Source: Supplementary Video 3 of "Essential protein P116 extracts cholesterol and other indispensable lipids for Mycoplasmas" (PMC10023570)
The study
The authors examine the structure and function of P116. As part of this they film living M. pneumoniae cells, a bacterium without a cell wall, and test whether antibodies against P116, or against the adhesion protein P1, change how cells attach and move on a surface.

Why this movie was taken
It is the control for the two antibody movies. The caption says only "control"; it is presumably without anti-P1 or anti-P116 antibody, but whether anything else was added is not stated. M. pneumoniae (strain M129 is the one named in the methods) was grown on chamber slides and filmed at 37 °C in PBS with 10% serum and 3% gelatin. Single grey panel, apparently phase contrast, with no fluorescent marker. Images were taken every 0.5 s and are shown at 20 per second. The methods give 10 min of observation, but the file has repeated frames (about 399 distinct), so the time covered here is uncertain. No scale bar or clock is given.

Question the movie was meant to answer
Under control conditions, do the cells move, and do they stay attached to the surface or detach, over the period filmed?

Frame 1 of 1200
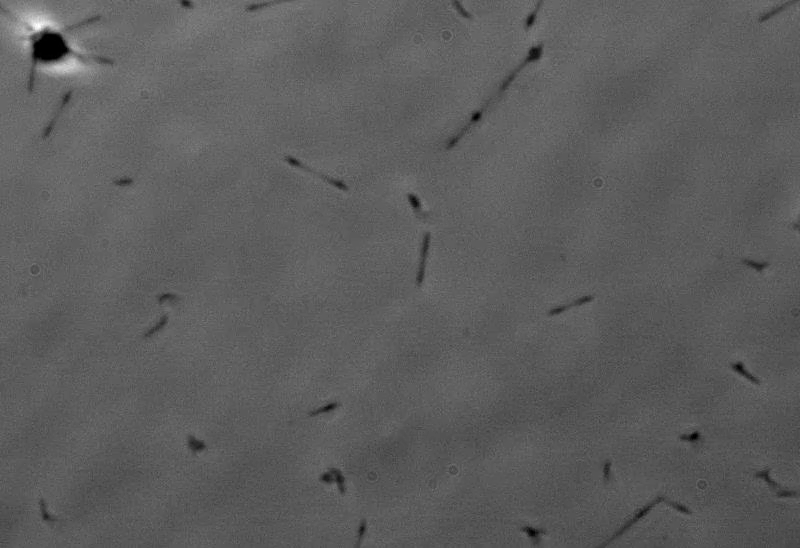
These are Mycoplasma pneumoniae cells, bacteria with no wall, whose shape comes from a membrane supported by an internal protein cytoskeleton. From other work, each cell builds an attachment organelle at one pole. There, P1 and its partner proteins P40/P90 bind sialylated sugars, here probably on serum glycoproteins coating the slide, and repeated binding and release lets the cell glide with that pole leading. P116 gathers cholesterol and other lipids that the cell cannot make for itself. The antibody movies ask whether blocking P1 or P116 disturbs attachment or movement; this control sets the baseline.

At the start, the population is sparse and most cells lie in focus as slender, tapered bodies, as expected for cells held flat on the surface. Several are long, with two dense bodies joined by a thin filament. These are probably dividing cells, since daughters of this species are known to pull apart by gliding, though cells touching end to end could look similar. Others sit in small, angular clusters, and one thick, dense aggregate has slender cells radiating from its edge, probably with some anchored to the glass. The attachment organelle cannot be identified with confidence at this resolution, so leading poles are unknown. One frame cannot show which cells are gliding or how firmly they hold.

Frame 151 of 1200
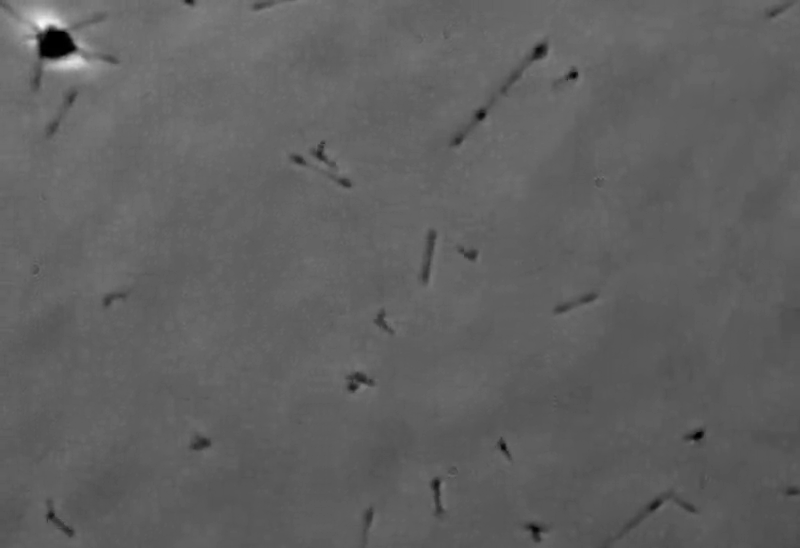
Many short cells are now travelling while staying sharply focused, as expected of cells gliding on the surface. They take different, turning paths past stationary neighbours, which argues against flow carrying them; the small shift shared by all the fixed cells is drift. One angular cluster travels as a unit, turning and reversing but ending well away from its start, so its members probably adhere while one or more attachment organelles pull. The short cell near the long rod lingers, then leaves, fitting intermittent gliding.

The rod, the long linked bodies, the bent pair and the thick aggregate hold their places. Adhesion alone therefore does not ensure travel: these cells may be between bouts, lack an active organelle, or have poles pulling against each other. The linked bodies neither lengthen nor separate, so nothing yet confirms that they are dividing. Some cells disappear from their earlier positions, but gliding away explains this as well as release, and no detachment is clear.

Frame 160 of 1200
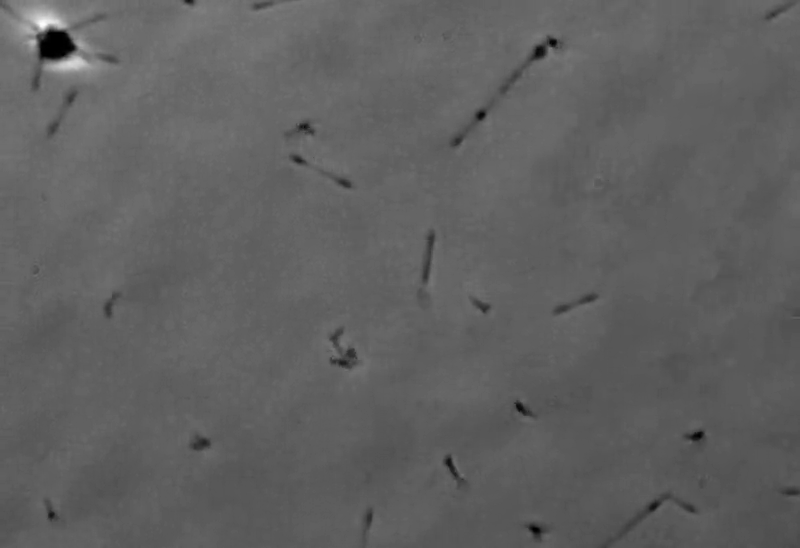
The gliding cells now run into and part from one another. Two small clusters in the middle of the field converge until they touch, each changing shape as it goes, so their cells probably pull in different directions while staying stuck together. Such meetings could build larger aggregates, though contact alone does not prove adhesion. A short, dense cell reaches the end of the longest linked body without dislodging it. In the lower left corner, a short cell that had glided in and laid itself across a small held cell now swings clear and leaves, while the held cell keeps its place. These are two cells that touched, not daughters separating; the larger bent pair at the lower right keeps both its arms.

Two short cells in the lower field rock almost in place, then advance, again fitting intermittent pulling by the adhesion machinery.

A blurred body appears beside the stationary rod and moves to its lower end without becoming fully sharp. It is probably a cell or small clump above the glass, either unattached or only loosely held. Where it came from is not visible, so it does not establish detachment.

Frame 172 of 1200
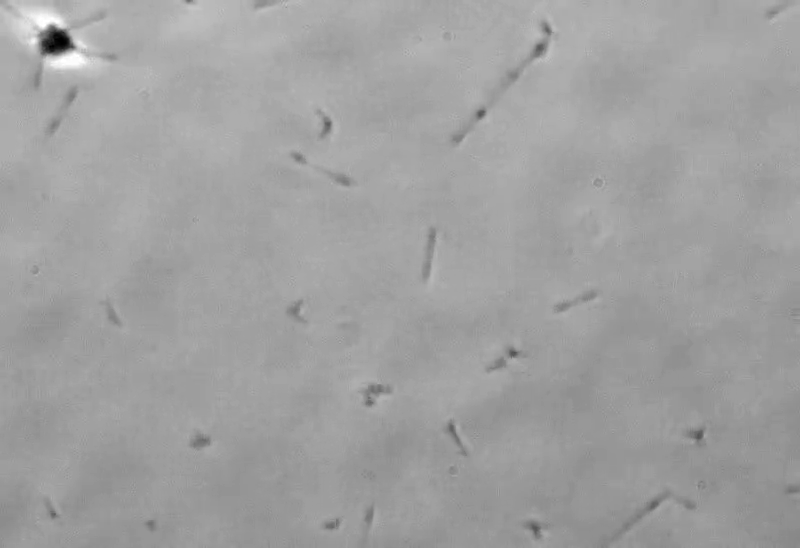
The gliding cells keep making and breaking contacts, so touching does not commit them to staying together. The two clusters in the middle of the field separate at once and move apart in opposite directions, which weakens my suggestion that such meetings build aggregates. Nearby, two short cells approach from opposite sides and touch, again arguing for self-driven gliding over flow. A slender cell in the lower field advances about a body length with its denser end in front and its narrow tail swinging behind. That end is probably the attachment-organelle pole, though the organelle itself is not resolved.

The small cell at the tip of the longest body swings around but stays in contact, and the long body does not follow. The blurred body at the rod's lower end briefly becomes sharper alongside it, then leaves, probably a transient contact without stable adhesion.

The light flickers, then settles brighter, close to the point where both antibody movies flash or go blank for the addition. A later study with the same assay gave its controls plain PBS (PMC11984735), so this may be a mock addition. If so, it disturbed little: the gliders keep moving, the rod and linked bodies hold, and no attached cell clearly detaches.

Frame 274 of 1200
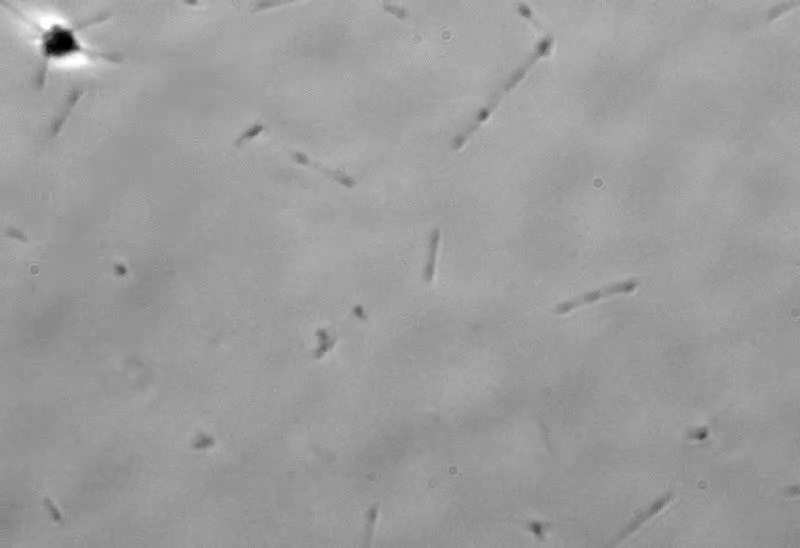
The gliding cells keep working as individuals, and contacts with stationary cells end in different ways. One short cell skirts the linked pair, pivots for some time beside its upper end, then moves off without dragging the pair. The body to the right of the rod nearly doubles in length, but only after a short cell arrives at its far end and swings into line. This is joining, not growth, so end-to-end contact can indeed mimic division.

The small cell at the tip of the longest body now reaches away at an angle, still joined by a thin link. It probably pulled until that link or an anchored partner restrained it. The bent pair's short arm glides away in focus, while its long partner holds fast.

Late on, two gliding cells in the lower middle field lose focus together and are gone within a few images. One was a strongly focused, slender cell; it blurs in place and leaves only a faint, displaced streak, while nearby held cells stay crisp. Refocusing cannot explain that, and gliding does not carry a cell off so fast. They probably let go of the glass, the first good sign of release among these control cells.

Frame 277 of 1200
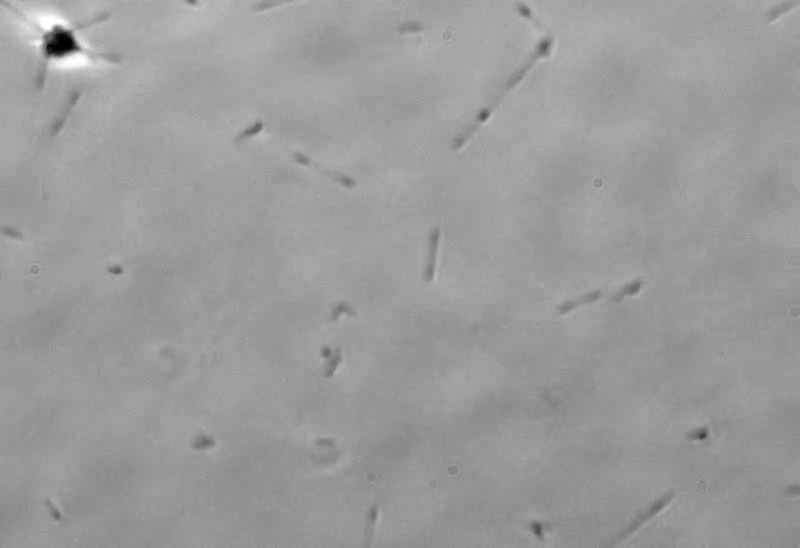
The end-to-end contact to the right of the rod now comes apart, confirming that these were two cells that had touched rather than one growing. The cell that had swung into line turns out of it and a gap opens, while its partner holds its place. It probably pulled free with its own adhesion machinery, since nothing else nearby shifts with it.

In the middle of the field, the small compact body opens into a bent arch as it moves toward the neighbouring cluster, and that cluster advances and rearranges into a round part beside a short rod. Both could be flexible wall-less cells bending, or a few cells pivoting against each other.

In the lower middle, a blurred, haloed body becomes more distinct, so a cell or clump there is probably nearing the glass; stable attachment is not shown. A second blurred body drifts to the left of the cluster. The streak near the place where the slender cell vanished shifts and fades further, fitting a released cell being carried off in the medium.

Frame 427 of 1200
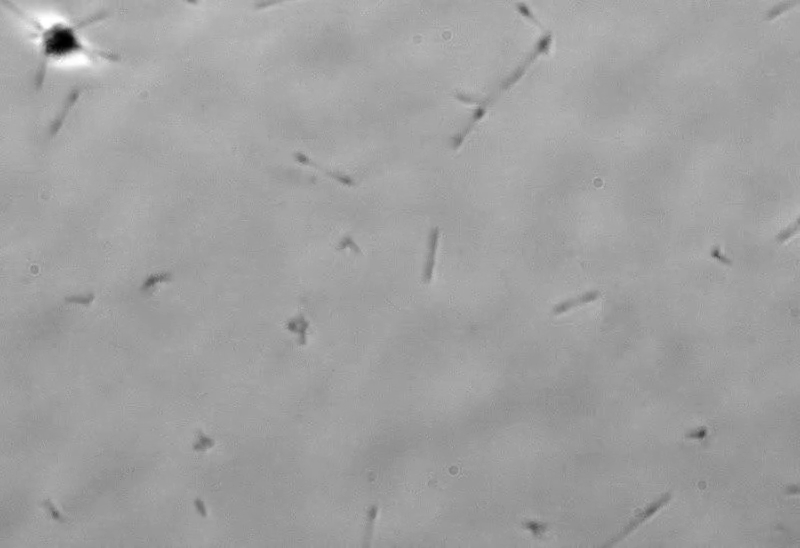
The population keeps splitting into cells that glide and cells that hold. The cell that had swung out of line to the right of the rod glides away with its dense end in front, while its partner keeps its place and angle. Their contact therefore carried too little force to dislodge an anchored cell. A blurred body then comes into focus just beneath that partner for a moment and blurs again, probably an unattached cell touching without gripping.

A short cell meets the upper dense end of the longest body, travels along it to its lower dense part and swings about there, finally pointing outward like a side arm. Its arrival makes attachment by a passing cell more likely than branching. The middle clusters meet, stay compact for a while, then part again, though I cannot be sure which cells leave in which group.

The short cell that had lingered above the linked pair glides round in a loop, kinks, then loses focus and ends as a hazy, drifting halo beside the pair, which stays crisp. It touches down only briefly in between. This is probably release of a gliding cell from the glass. The haloed body I thought was nearing the glass also drifts on, so it did not stably attach there.

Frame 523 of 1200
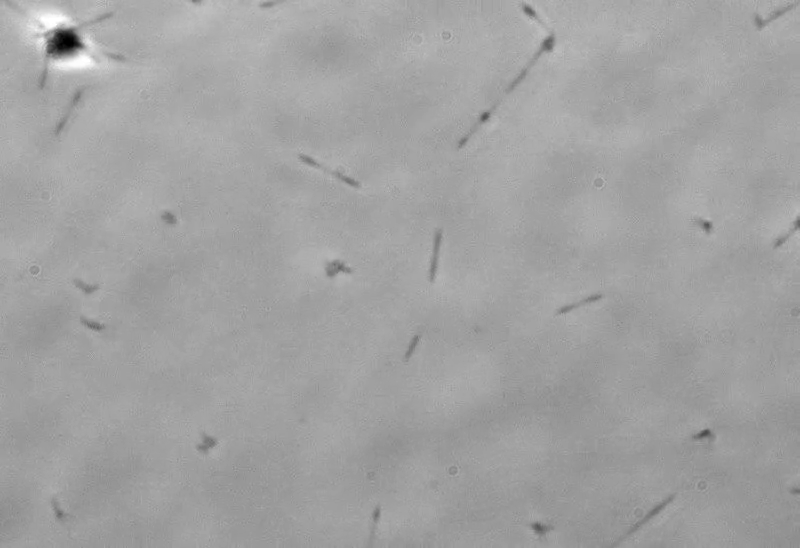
Gliding continues, and most movers stay in sharp focus, so adhesion and travel still go together. The side arm leaves the longest body, confirming that it was a passing cell rather than a branch. It glides to the linked pair, slips along to the pair's upper end, carries on toward the aggregate and then turns down the left side of the field. The arched body takes a similar route ahead of it and finally leaves over the upper edge, staying compact; it therefore moves as one unit, though one bent cell or a few joined ones remains unresolved.

A short cell comes up from the lower edge, passes an anchored body and stops beneath the rod, fitting intermittent gliding. The middle cluster rocks from side to side, then shifts toward the rod, probably as the balance of pulling among its members changes. Two short cells near the left edge circle and approach each other, then part.

The anchored bodies all become slimmer and crisper together, which is refocusing, so the narrow waist now visible in the body right of the rod is not evidence of new constriction. None of them detaches.

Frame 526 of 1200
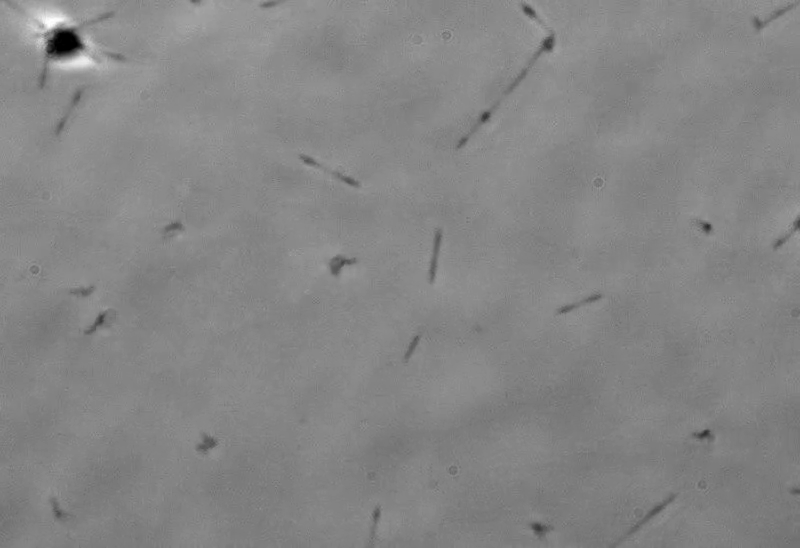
The movers mostly turn and change shape in place over this very short step, while the anchored cells keep their positions. The lower of the two short cells near the left edge swings from one diagonal to nearly the other, and its upper neighbour flattens from a bent outline. With little net travel, each probably pivots about a point still held to the glass while another part pulls or swings free.

The cell that had been the side arm, compact a moment ago, opens into a longer, slightly arched outline as it glides back toward the middle of the field. I could follow it as a single small body, so one bending wall-less cell is more likely here than several joined ones. The middle cluster also rearranges and edges toward the rod.

The illumination dims abruptly, so the darker cells have not become denser; the gliders' steps are no longer than before, so their turns are real. No cell detaches.

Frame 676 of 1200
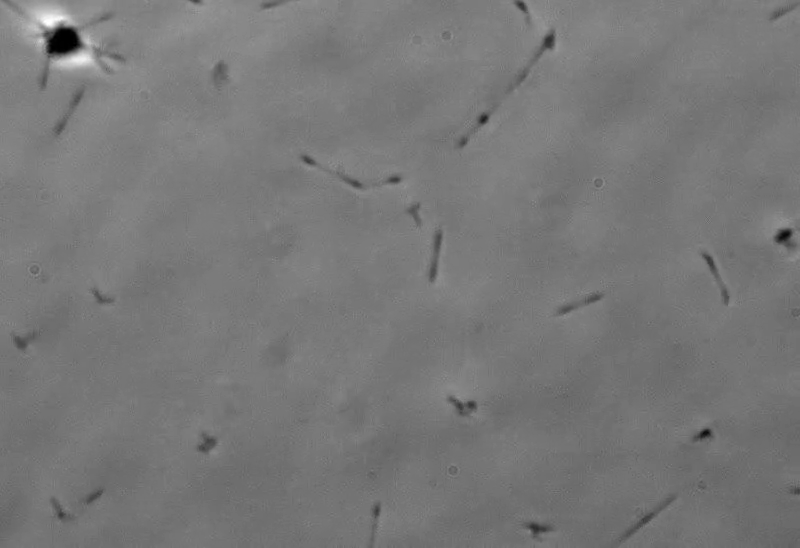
The gliding cells now pull on their contacts hard enough to form and break thin links. The two short cells near the left edge meet, draw apart into a dumbbell with a thin bridge, then separate and leave in different directions. Because they began as separate cells, this dumbbell is not a division; it probably reflects sticky, deformable membranes under opposing pulls, and it makes shape alone a poor guide to dividing cells.

The same thing starts at the right edge. A short cell glides in from below, joins the lower end of the anchored body and draws out a thin link. The outer part of this chain then comes away from the dense body as one slender, two-ended body. Another short cell joins the lower end of the linked pair and swings outward, so the pair lengthens by contact rather than growth. The small cell at the tip of the longest body remains linked until the very end, when it begins to part, and the long body stays put.

The middle cluster travels past the rod into the lower field, still compact. Near the lower left, a short cell crosses a held, bent cell and emerges beyond it. No anchored cell clearly lifts off the glass.

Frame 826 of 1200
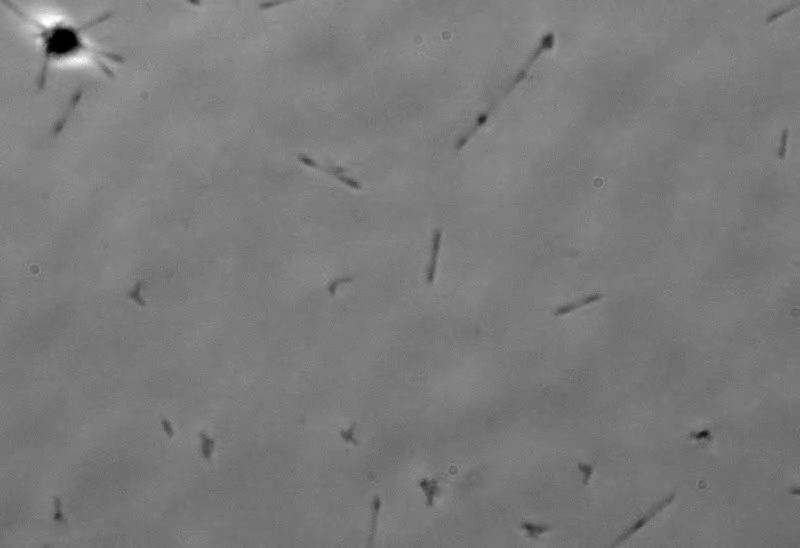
The gliding cells keep exchanging partners while the anchored cells hold, so the control population is still both attached and motile. At the right edge, the slender two-ended body straightens, thins in the middle and snaps, and its two halves glide off in opposite directions. It looks just like daughters pulling apart, but one end of this chain had been supplied by a visiting cell, so contact is the safer reading. The dense body it came from then slides out over the right edge, so the whole chain has dispersed.

The short cell that extended the linked pair leaves its end, and the pair returns to its earlier length, supporting contact rather than growth. A short cell then stands just below the pair for much of the interval before leaving that spot, again fitting intermittent gliding.

The middle cluster glides to the held cell at the lower edge, meets a short cell and wanders back without dispersing, so its members probably stick together more firmly than passing cells do. Near the lower left, a short cell leaves the bent, held cell and travels toward another body that turns and changes outline without moving away, probably pivoting on a surface contact. Another crosses the longest body without displacing it.

Anchored cells blur and sharpen together, so temporary blurring here is not evidence of detachment.

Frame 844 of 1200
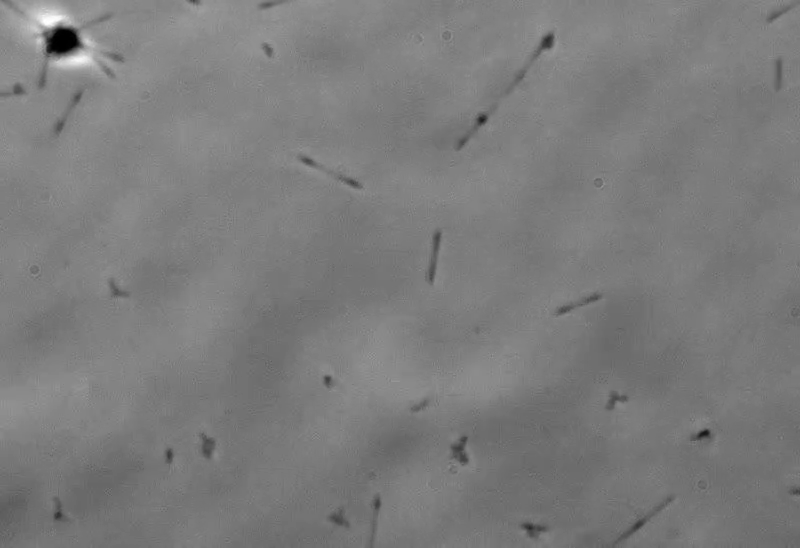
The population is now gaining cells at the surface as well as holding the ones it has. Below the rod, a faint, blurred body sharpens into a slender cell, swings from one diagonal to the other and travels toward the lower field in focus. This is the clearest sign so far of a cell settling from the medium and then gliding, probably once its adhesins engaged the coated glass. A second blurred body sharpens between the aggregate and the longest body, though it has had little time to prove stable attachment. A blurred body beside the linked pair leaves without joining.

A small arched body to the lower left of the rod, not the one that left earlier over the upper edge as far as I can follow, closes as it advances, and the cluster below it reaches the held cell at the lower edge. Meanwhile, the middle cluster turns and moves away from that edge, as does the three-armed cluster to its right. These opposing paths again favour self-driven gliding over flow. The rod, linked bodies and aggregate hold fast, and none clearly detaches.

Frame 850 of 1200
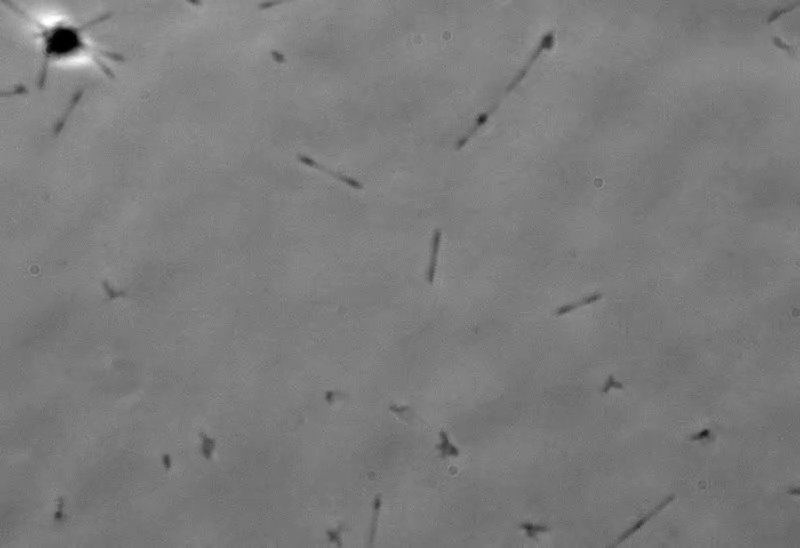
The newly settled cells behave like surface gliders, which strengthens the case that cells are joining the attached population. The one below the rod swings through a new angle and moves sideways, still visible though paler. The body between the aggregate and the longest body stays in focus while it turns and creeps along, so it is probably now held on the glass too. A faint line runs from the first cell toward the middle cluster; it could be a membrane thread or leftover compression.

Near the upper right edge, a slender cell tilts, bends and advances to its neighbour, probably led by an adhesive pole that changes heading. The arched body reopens a side arm as it moves toward the lower field, again showing flexible or jointed behaviour. The cluster beside the held cell at the lower edge turns and slides past without moving it, while the middle cluster and its right-hand neighbour take different directions.

The rod, linked bodies and aggregate hold; no cell clearly detaches.

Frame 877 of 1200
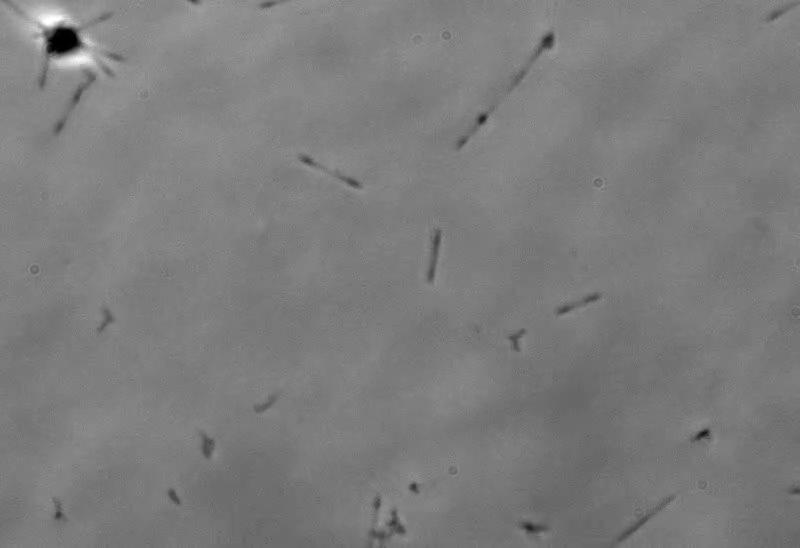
The attached population is now losing cells as well as gaining them. The newly settled cell between the aggregate and the longest body turns in focus, blurs into a pale halo and is gone, so I was too confident that it was held; it probably released from a weak attachment. The bent cell near the upper right edge also blurs and disappears while its neighbour stays sharp, which refocusing alone would not explain.

The settled cell below the rod does hold. It keeps gliding in focus, crossing paths with the arched body, which heads the other way and draws compact again. The three-armed body passes close under the anchored body right of the rod, rotating but keeping its arms, so its members probably adhere firmly or it is a single branched cell.

At the aggregate, a short cell glides in from the left edge and aligns with the upper end of the slender held body just beneath it, lengthening that body by contact. The middle cluster reaches the held cell at the lower edge, which does not shift. Long-held cells stay put.

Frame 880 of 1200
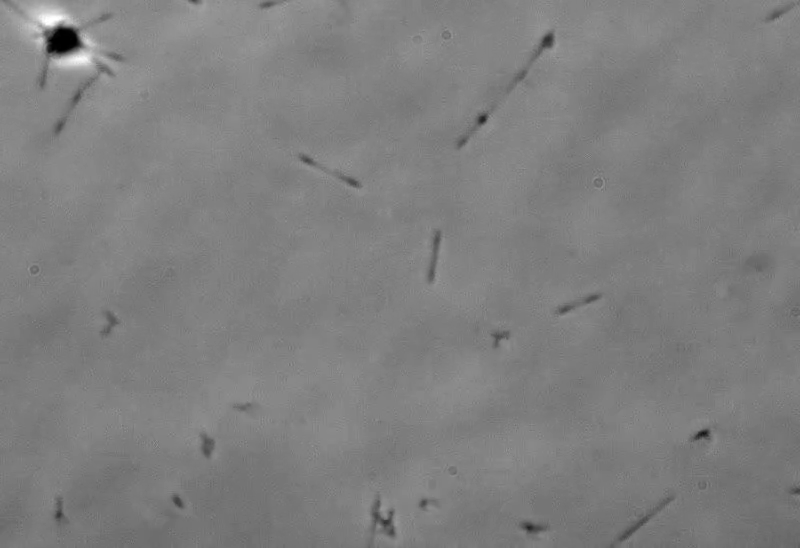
The gliders keep turning and flexing while the anchored cells hold, with no clear detachment in this short step. The three-armed body moves away from the anchored cell on its right and rotates, its arms changing angle but staying joined. Its parts probably pull in different directions, so net travel comes with turning.

What is probably the arched body moves toward the lower edge as a compact body, then opens a side arm again. Nearby, the cluster presses closer to the held cell, which does not shift. In the lower left field, a slender cell swings toward horizontal as it advances. It also pales, so a looser grip is possible, but it is still visible.

The short cell at the top of the held body beneath the aggregate now reaches toward a cell radiating from the aggregate, leaving that body in place. It may be moving from one contact to another.

Far to the right, a blurred body changes position without ever sharpening, so it is probably unattached in the medium.

